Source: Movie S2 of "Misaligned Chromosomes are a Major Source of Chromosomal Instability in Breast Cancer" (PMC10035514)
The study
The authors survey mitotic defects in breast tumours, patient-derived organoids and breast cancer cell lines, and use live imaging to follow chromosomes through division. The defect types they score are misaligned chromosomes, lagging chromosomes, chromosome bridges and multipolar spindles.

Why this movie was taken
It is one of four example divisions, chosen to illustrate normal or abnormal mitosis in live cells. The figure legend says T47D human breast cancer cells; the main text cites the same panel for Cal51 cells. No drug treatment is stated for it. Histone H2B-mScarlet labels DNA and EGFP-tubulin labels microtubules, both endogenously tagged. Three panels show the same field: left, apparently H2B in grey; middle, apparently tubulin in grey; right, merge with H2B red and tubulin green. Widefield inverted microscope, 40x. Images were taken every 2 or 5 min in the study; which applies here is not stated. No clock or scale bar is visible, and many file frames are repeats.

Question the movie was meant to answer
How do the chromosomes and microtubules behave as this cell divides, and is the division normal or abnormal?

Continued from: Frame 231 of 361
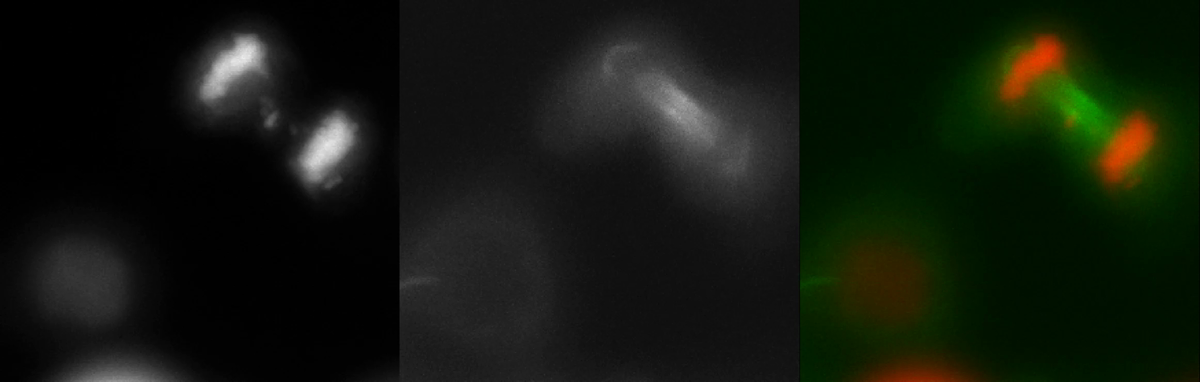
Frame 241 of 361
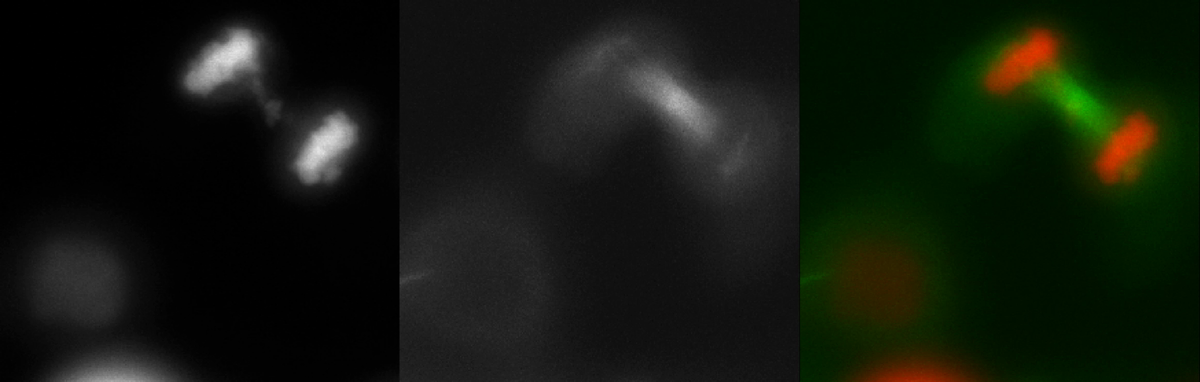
The cell is moving from late anaphase toward telophase, with its furrow well advanced and its central spindle tightening while chromatin still hangs in the midzone. The midzone tubulin bundle is shorter and more sharply defined, and the cytoplasmic tubulin haze around it has shrunk to about half its width over the sets. That fits a furrow gathering antiparallel microtubules together, though the indentation is much clearer on the inner side of the bend and closure is not shown. The sets are slightly farther apart and no longer parallel, perhaps because the two halves of the cell are bending about the furrow.

The midzone H2B body now sits at the end of a faint strand reaching one set, so my earlier reading that it was free of both sets needs revising. It may be a lagging chromatid with a stretched, trailing arm, or part of a bridge; no strand continues to the other set. The dimmer spot near that other set is no longer distinct.

The polar body now appears as a lobe on its set, making its inclusion in that daughter nucleus more likely, though overlap could look the same.

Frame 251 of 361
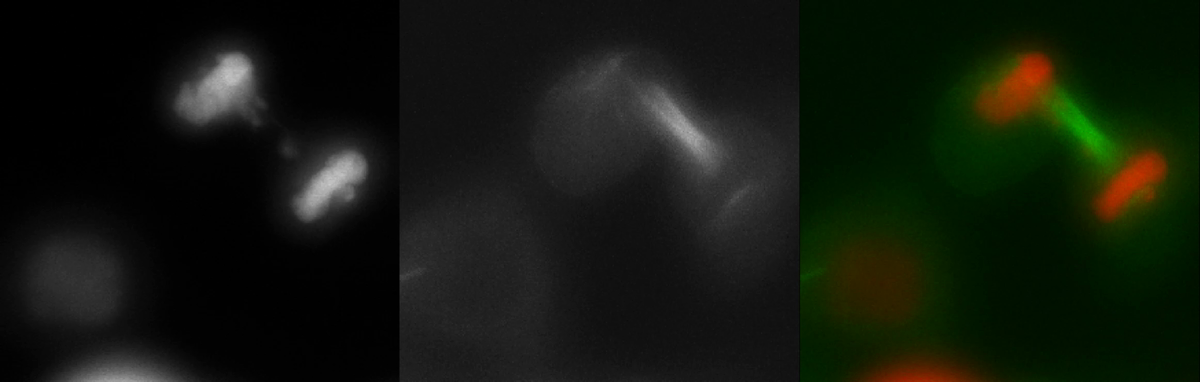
The cell is entering telophase, and the chromatin left between its daughters is being stretched thin. The H2B-labelled sets have moved farther apart and become smoother, round-ended bars, as compacting chromosomes do before nuclei re-form. The midzone tubulin has narrowed into a sharper bundle without clearly lengthening, so the wider spacing comes mostly from room opening between the bundle and the sets. Together with the rounder cytoplasmic haze of one daughter, this fits continued furrowing, though the bundle's own glow now fills the waist and hides any closure.

The strand from the midzone body has thinned to a barely visible thread, ending near two short projections on the far set. The body has dimmed and stayed about as close to its nearer set while the far set moved away. This stretching strengthens the case for a bridge or a lagging chromatid with an extended arm, but no link to the nearer set is visible.

The polar body again appears as a distinct knob, shifted along its set, so my suggestion that it was being incorporated is less secure; it could still form a micronucleus.

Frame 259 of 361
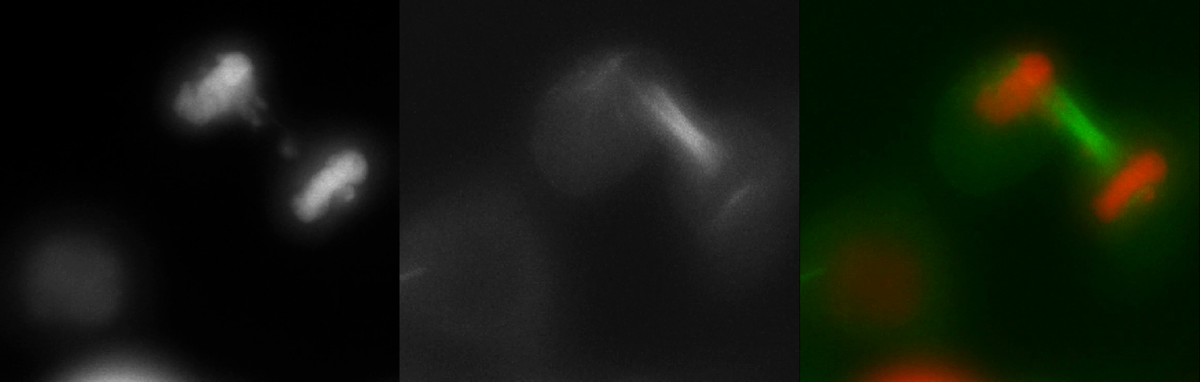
The cell has not visibly moved on from early telophase. The H2B-labelled sister sets, the thin thread, the midzone body and the tubulin bundle all keep their places. As before, this is most likely one repeated time point, so it does not show that stretching of the chromatin or furrowing has stalled.

The held view does show where the stray chromatin sits. The midzone body lies along the flank of the tubulin bundle, not clearly within it, so it could be held by chromatin tension, by microtubules, or by both; overlap in widefield cannot separate these. The polar body is joined to its set at most by a narrow contact, with a short tubulin streak in the pocket between them, probably remaining pole microtubules. Such microtubules might keep it from merging with its set as the nuclear envelope re-forms. Inclusion in the daughter nucleus and a separate micronucleus both remain possible.

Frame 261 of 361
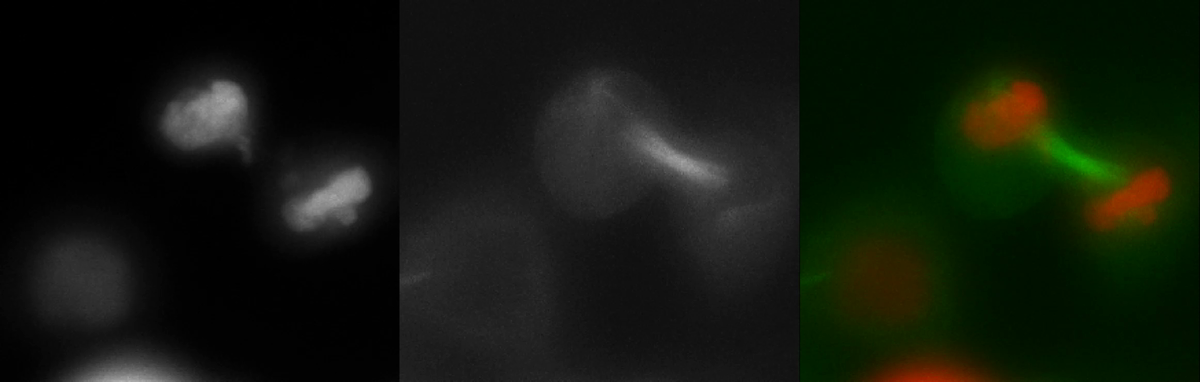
The cell continues into telophase, and its stray chromatin no longer visibly spans the gap. The thread has gone, leaving a short tail on the far H2B-labelled set and only a faint patch beside the nearer set, where the midzone body probably now lies. The stretched chromatin may have broken or recoiled toward both daughters, or simply left focus as the cell turned, so a very thin bridge cannot be excluded.

The tubulin bundle has bent into a slender arc while the sets stay about equally far apart. The two daughters are probably swinging about the furrowed waist, rather than the spindle elongating. One daughter's cytoplasm now has a clear, rounded outline, consistent with advanced furrowing, but closure is not shown.

The far set has become broader and rounder, which could be early nuclear re-formation or a bar turning face-on. The polar body is now a broader lobe on its set, again leaning toward inclusion, though overlap remains possible.

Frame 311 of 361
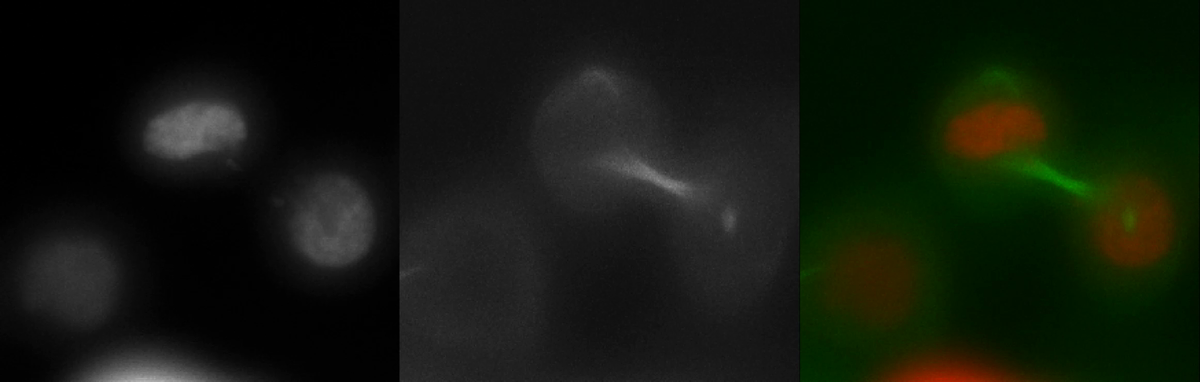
The daughters are re-forming nuclei in telophase, with two scraps of chromatin still left outside them. One H2B-labelled set has changed from a bar into a smooth, dimmer disc around a darker hollow, with a compact tubulin spot beside it, probably the centrosome nestled against the nucleus. Much of this change is probably the daughter turning to show the polar face, because its sister remains bar-shaped; decondensation may add to the dimming. The sister's earlier broadening has reversed, so it too was probably rotation.

The polar knob shrank to a bump and then vanished into the disc's outline, which favours inclusion in that nucleus, although it could be hidden above or below it. The far set's tail has become a small separate body, and another faint body persists beside the disc. These may be remnants of broken or recoiled stretched chromatin, and could become micronuclei. No strand joins them.

The tubulin bundle has narrowed, consistent with midbody formation, but abscission is not shown.

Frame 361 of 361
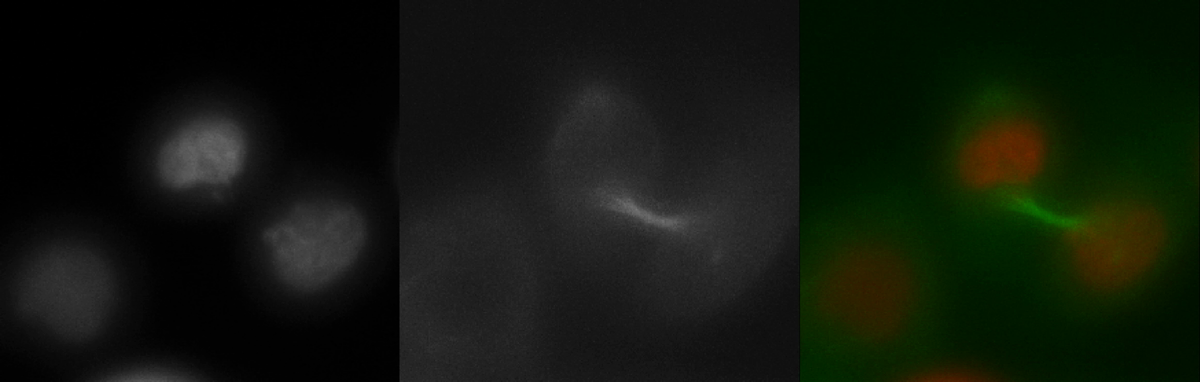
The two daughters are leaving mitosis with rebuilt nuclei, still joined by a microtubule bridge. The H2B-labelled bar has rounded into a bean-shaped nucleus, while its sister has become larger, dimmer and less sharply hollow. This fits chromatin decondensation and nuclear import, though turning, defocus and bleaching may contribute. The centrosome-like tubulin spot has faded or left focus. The nuclei now lie about 15% closer together. The tubulin bundle between them has dimmed but is not clearly shorter, so the approach probably comes from the daughters swinging or settling together, not from loss of the bridge. The bundle probably flanks a midbody; abscission is not seen.

The stray chromatin has two fates. The body beside the larger nucleus now forms a bleb on its edge, perhaps through nuclear expansion, fusion or simple overlap. The other remains a tiny separate body beside the bean-shaped nucleus, a candidate micronucleus, although no envelope marker confirms this.

Overall, the division was bipolar but abnormal: chromatin was off the plate at anaphase onset, then lagged in the midzone. A transient bridge remains possible, but an uneven chromosome count is unproven.

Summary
To divide, this cell builds a microtubule spindle, attaches sister chromatids to opposite poles, aligns them, and separates them into two nuclei. H2B-labelled chromosomes began in prometaphase beside a lopsided tubulin patch (frame 1). The patch became a bowed, then clearly bipolar spindle by frame 51. Most chromosomes formed a plate by frame 101, but small bodies repeatedly appeared off it near a pole. Sisters were first visibly apart at frame 191, with chromatin still unaligned. Chromatin then lagged in the midzone (201-231), and a strand stretched from it toward one set (241-251) before disappearing by 261. Meanwhile the cytoplasm began to pinch at frame 211 and its waist was about half the daughters' width by 241, as tubulin concentrated into a central bundle. Nuclei were re-forming by frame 311, and at 361 the daughters had rounded nuclei but remained joined by microtubules.

The file holds 37 time points of ten frames each. Frame 1 to visible separation is therefore 19 intervals: 38 min at 2 min each or 95 min at 5 min. Mitotic entry was not filmed, so this is a minimum.

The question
The division was bipolar but abnormal, and the movie answers that part clearly. Two poles separated two main chromosome sets; I saw no lasting extra pole. The early one-sided spindle is not the fault, since the study's normal division passes through a similar stage.

The most distinctive error is misalignment: a body lay near one pole at all six time points from frame 141 to anaphase (191). In the study's normal division an off-plate body also appeared, but it joined the plate before sisters parted. Its lagging and bridge examples had no body by a pole at anaphase onset.

Chromatin between the sets (201-251) adds probable lagging. The strand at 241-251 could be a stretched arm or a transient bridge, but continuity to both sets was never shown, whereas the bridge example has a strand spanning both. Single-plane widefield and spindle rotation prevented tracking individual bodies, and H2B cannot reveal kinetochores or chromosome counts.

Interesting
First, the cell entered anaphase with a body still beside a pole (191). In other work, misaligned chromosomes with both sister kinetochores attached to one pole can satisfy the checkpoint (PMC10082326); an acentric fragment is the alternative. I am fairly sure of the position, unsure of the cause. Imaging tagged CENP-A and Mad2 in three dimensions would distinguish these.

Second, stray chromatin had different fates. The polar body lost its separate outline on its daughter's nucleus by 301. Of the midzone remnants, one became a bleb on that nucleus and the other a tiny body beside its sister (361). Fusion versus micronucleus formation could explain this, but overlap could mimic it. Confidence is low to moderate. Lamin B1 and BAF labels, z-stacks and longer follow-up would test it; PICH labelling in anaphase would show whether a bridge came first.

Third, the spindle swung by about 25 degrees during alignment (101-151) and about 40 degrees in anaphase (211-231), and the daughter nuclei later drew closer. Weak cortical anchoring or loose adhesion could allow this. The rotation is clear; the cause is a guess. The normal division's plate also turned, so rotation alone need not cause errors. Imaging NuMA and dynein at the cortex, on adhesive micropatterns, would test both ideas.

